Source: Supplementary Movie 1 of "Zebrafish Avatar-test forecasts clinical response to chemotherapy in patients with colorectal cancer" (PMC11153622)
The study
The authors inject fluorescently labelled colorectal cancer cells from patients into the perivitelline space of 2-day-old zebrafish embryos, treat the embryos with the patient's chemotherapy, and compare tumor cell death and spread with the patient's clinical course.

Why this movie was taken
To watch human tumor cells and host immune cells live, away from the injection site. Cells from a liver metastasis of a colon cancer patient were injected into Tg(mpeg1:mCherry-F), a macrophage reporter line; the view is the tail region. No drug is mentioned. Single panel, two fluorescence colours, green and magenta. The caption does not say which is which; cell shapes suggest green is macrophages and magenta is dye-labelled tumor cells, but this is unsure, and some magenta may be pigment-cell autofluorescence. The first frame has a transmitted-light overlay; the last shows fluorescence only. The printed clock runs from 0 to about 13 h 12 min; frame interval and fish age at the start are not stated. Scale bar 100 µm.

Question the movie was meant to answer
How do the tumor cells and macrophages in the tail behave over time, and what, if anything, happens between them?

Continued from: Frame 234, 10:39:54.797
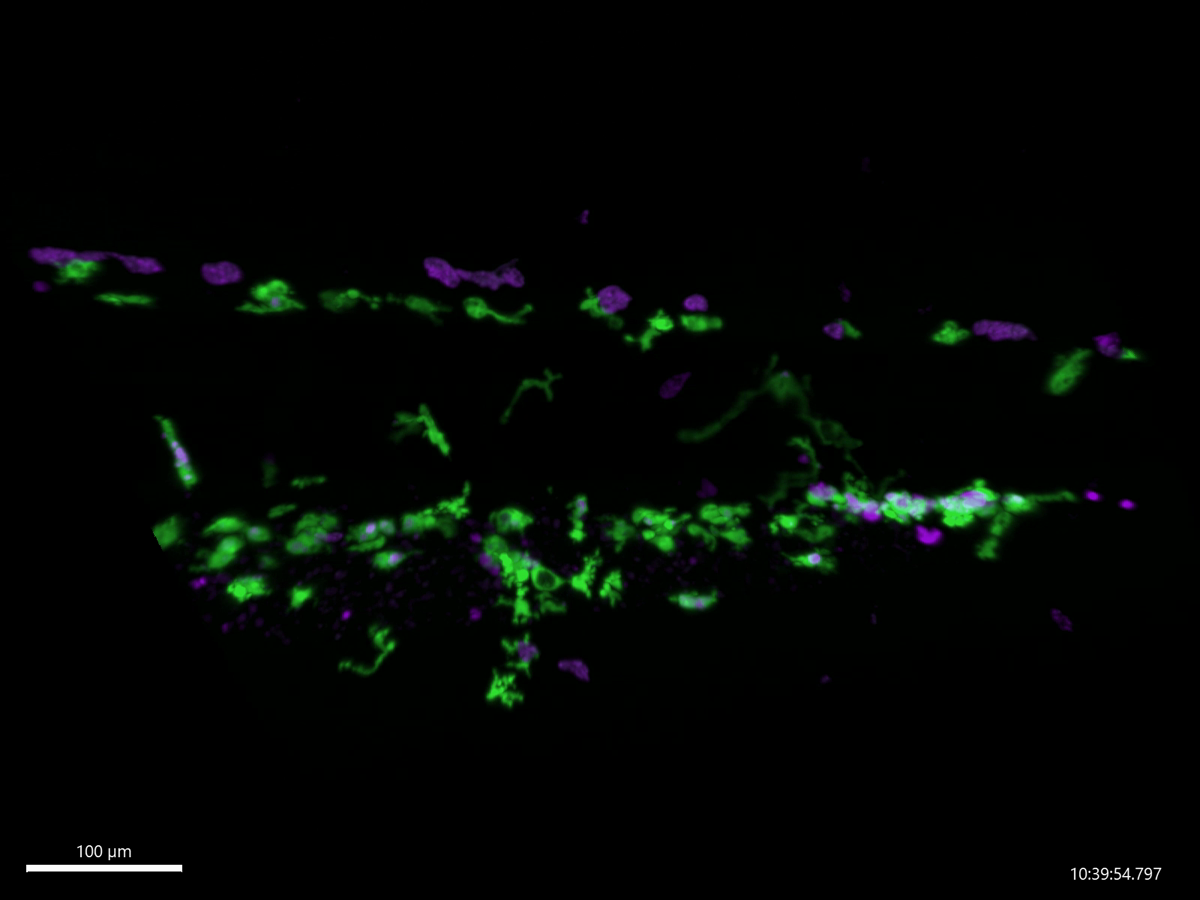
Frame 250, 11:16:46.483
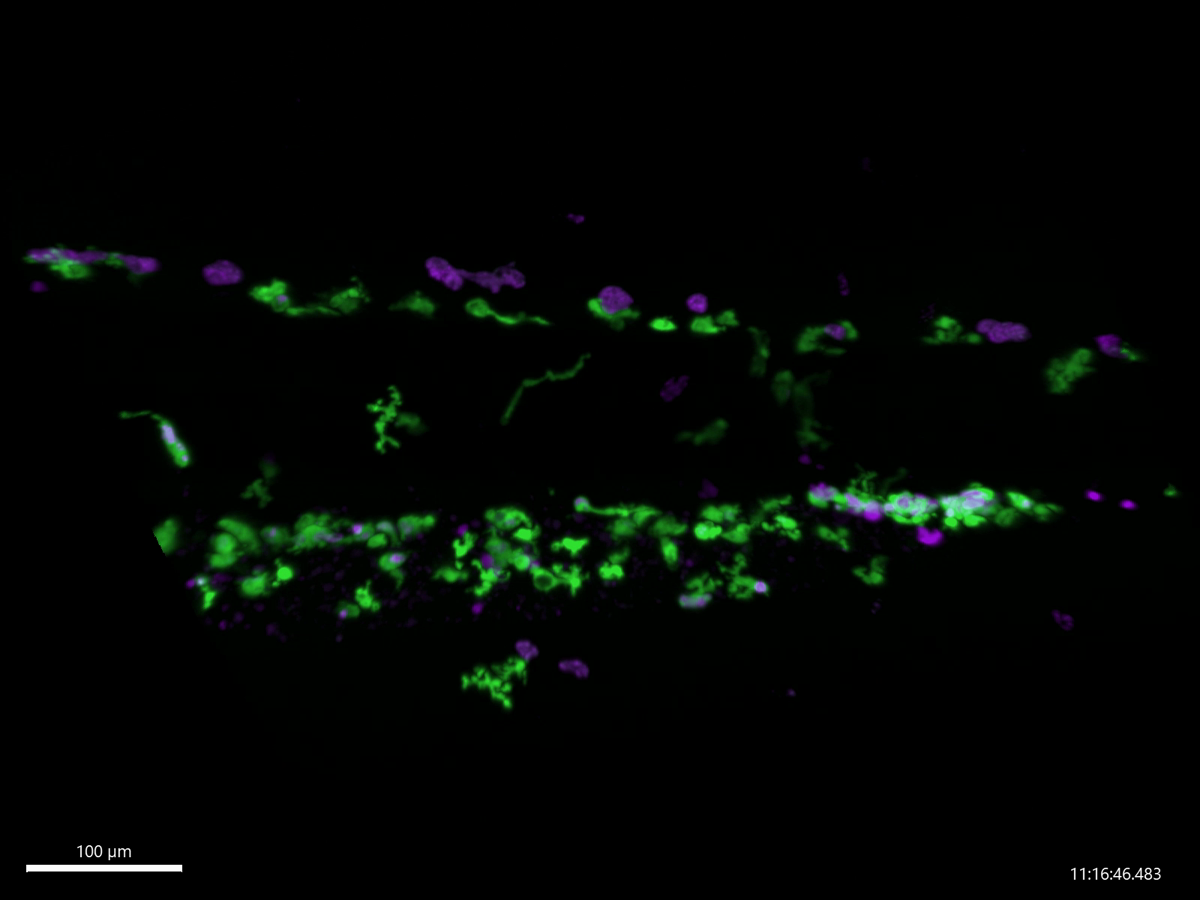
The swarm has now largely resolved into separate macrophages distributed through the mid-plexus, many compact, others still extending arms. Its vacuole-like cell remains, but the vacuole shrinks from about 10 µm across at 10:39 to about 6 µm by 11:16, which would fit a phagosome digesting unlabelled contents or a vesicle losing fluid. Together these changes suggest a shift from collective recruitment to local surveillance. The deep macrophages whose arms appeared joined retract and separate by about 11:12, so that network was transient contact or overlap, not a lasting connection.

The dye-carrying macrophage beneath the main cluster again supports internalised tumour material: between about 10:58 and 11:16 it travels roughly 30 µm anteroventrally with its core, approaching the still-covered angular cell. The dye-carrying rod also extends a long process headward, showing that loaded macrophages can still probe and migrate.

At notochord level, one thin cell shortens by 10:56, then re-extends to about 65 µm from a nearly fixed ventral end, fitting probing rather than travel. Another macrophage passes beneath the ventrally displaced tumour cell without visible uptake. The main cluster and both posterior bodies persist.

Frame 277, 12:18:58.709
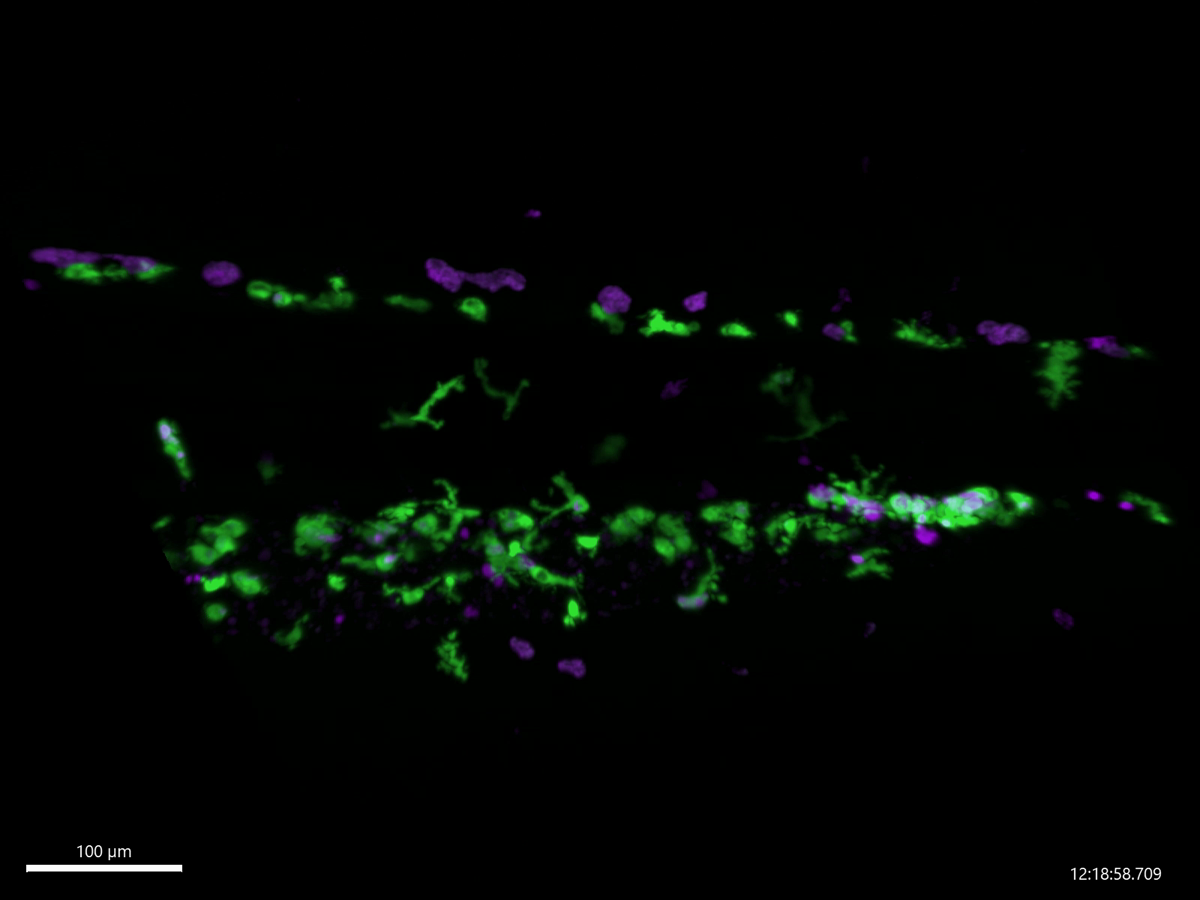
The macrophages have shifted from leaving the swarm to sustained local probing, and those with dye-positive material remain active. The angular cell has now stayed covered for about three hours. Its macrophage keeps a roughly 30 µm dorsal arm out while the dye stays at its base, making uptake more likely than my earlier reversals suggested. The dye-carrying macrophage near it goes about 20 µm further headward by 11:30, then carries its core about 80 µm posterodorsally, back beneath the main cluster, by 12:12. Along the cluster's ventral edge, two small round dye-positive cores appear within macrophage signal between 11:21 and 12:02, so macrophages may be taking it apart piecemeal.

In the mid-plexus, elongated macrophages still radiate around the dye-positive patch, so "largely resolved" overstated the dispersal. The vacuole there has shrunk to about 3 µm, as completed digestion would look, although its contents were never visible. At notochord level, one cell flattens into a rod by 11:51, then branches; the neighbouring thin cell swings its dorsal arm headward from a nearly fixed ventral end, again like probing.

The ventral fin group splits; one macrophage covers the pigment-like cell at 11:46 and exposes it by 11:58. Macrophages revisit the two posterior bodies, which persist, as does the main cluster.

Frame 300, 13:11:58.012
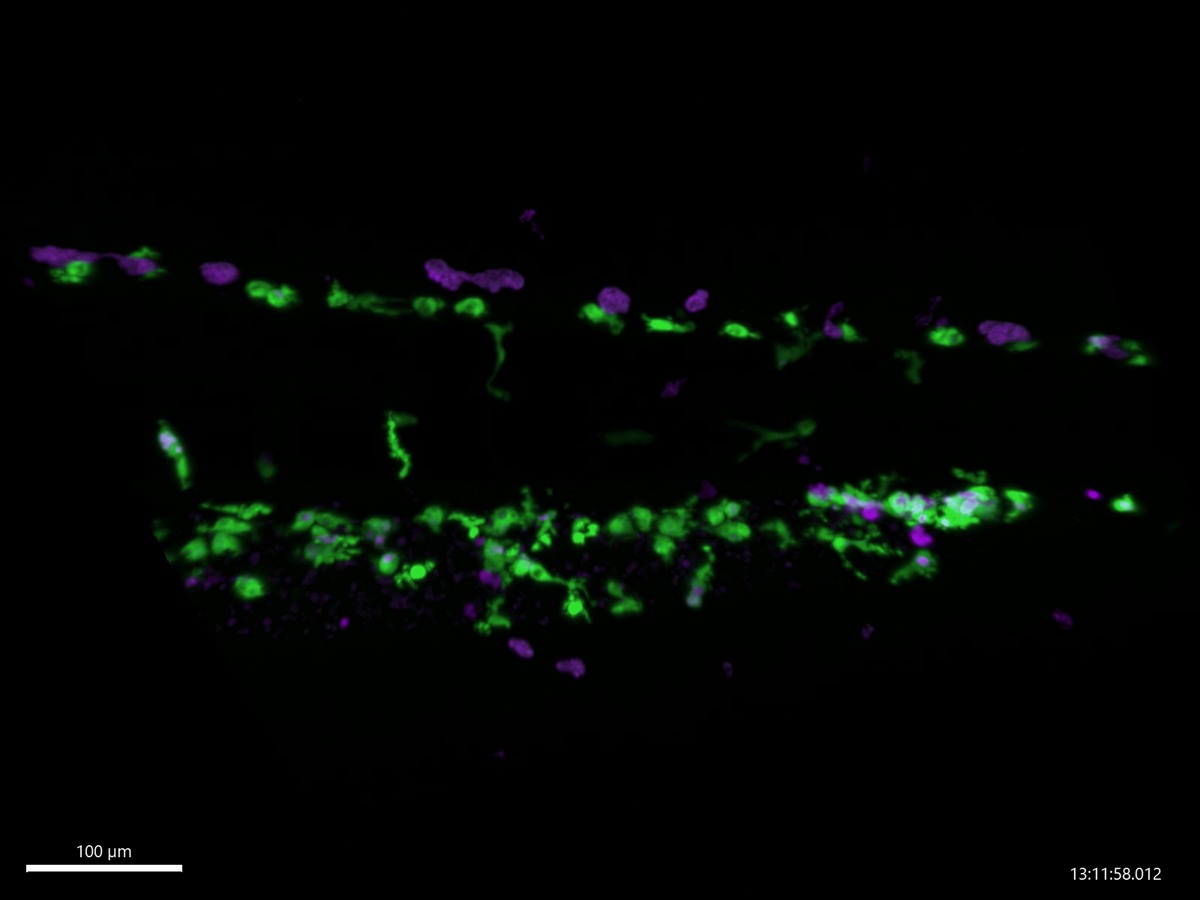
The macrophages now provide the first likely capture at the two posterior dye-positive bodies, after hours of inconclusive visits. A branched macrophage hovers beside them, overlaps the more posterior body from about 12:37, extends across it by 12:46, and from 12:51 to the end is compact around a dye-positive core. That shape fits engulfment, but 20 minutes is short given earlier reversals; the other body remains bare.

The dye-carrying macrophage beneath the main cluster moves about 40 µm posteriorly with its core by 12:37, then stays below the ventrally displaced tumour cell, which remains largely uncovered. The angular cell's dye changes shape with its macrophage, further favouring uptake.

At notochord level, one macrophage climbs into the dorsal row by 12:37–12:46. Another then leaves the plexus and by 13:11 reaches the same dim, deep cell visited earlier, suggesting a shared vessel or tissue boundary.

The main cluster keeps its outline, with the small dye-positive cores still at its ventral edge. Its dye is about 40% dimmer than at 3 h, but an uncovered posterior body had faded about as much before its capture, so dye loss or bleaching explains this as well as clearance. The movie ends with selective probable uptake amid mostly unproductive contacts.

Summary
Human tumour cells, probably carried by the circulation, lodge in the tail's caudal vein plexus, where the embryo's resident macrophages survey, touch and sometimes engulf them. The colour assignment is inferred. At 0:00 presumed tumour cells form a cluster about 100 µm long beneath the notochord, with others scattered singly. A macrophage reaches a lone tumour cell at 0:59 and rings it by about 3 h; the cell's dye splits in two by 3:24 and into at least three pieces, in separate macrophage bodies, by 5:08. One piece then moves about 100 µm tailward (6:54–9:12).

From about 5:03 macrophages converge on the mid-plexus. They pack together by 5:33–6:54, loosen from about 7:30, and disperse between 8:21 and 11:16 as thin searchers, some crossing to the dorsal row. One keeps a vacuole-like centre that appears at 7:51 and shrinks between 10:39 and 12:18. Meanwhile a macrophage beneath the cluster repeatedly travels with a dye-positive core (5:10–12:37). A dye-positive cell appears beside the cluster at 8:30, leaves by 8:49, and a similar one lodges in mid-plexus at 8:51–9:05, probably one circulating cell. One of two posterior bodies is probably captured at 12:51–13:11. The main cluster persists throughout.

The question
The movie answers this partly. Most tumour cells stay put, a few seem to be moved by flow (2:25, 8:30–9:07), and macrophages patrol, make repeated contacts and sometimes probably engulf. The best evidence for uptake is dye that breaks up inside macrophages, or moves with them: the lone cell (3:24–5:08) and its travelling piece, the carrier beneath the cluster (5:21, 8:00, 9:16, 11:16, 12:37) and the rod-shaped cell at 10:26. The angular cell, covered from about 9:12, and the late capture at 13:11 are supportive but less certain.

Most contacts are unproductive: the posterior bodies survive many visits (5:08, 9:16, 10:26), and the cluster remains at 13:11. Its dye dims by about 40%, but uncovered dye fades too, so this does not measure clearance. Projected overlap, uncertain labels and pigment autofluorescence prevent proof of uptake, and no killing or tumour-promoting effect is shown.

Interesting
1. Macrophages swarm without clearing an obvious tumour target (5:03–8:00). The lasting dye-positive patch, and a dye-free vacuole that opens and later shrinks, suggest that they answered and perhaps digested dying host tissue. The swarm is clear, but its cause is a guess. Labelling dying cells, neutrophils and vessels, in embryos with and without tumour cells, would test it.

2. Macrophages break up a tumour cell, and its dye then spreads, so they could carry tumour material or label through the tail. I am fairly confident that cargo moves with them, but not that it is living tumour. A genetically encoded tumour label, with acid-sensitive and viability reporters in 3D, would separate live cells, digested remains and transferred dye.

3. Macrophages visit the posterior bodies for hours before one is probably captured. The target may have acquired an "eat-me" signal, may have been shielded by a vessel wall, or may simply have met a more phagocytic macrophage. Confidence is low, with one event seen for about 20 minutes. Annexin V imaging, a vessel reporter, CD47 blockade and longer recording could distinguish these.

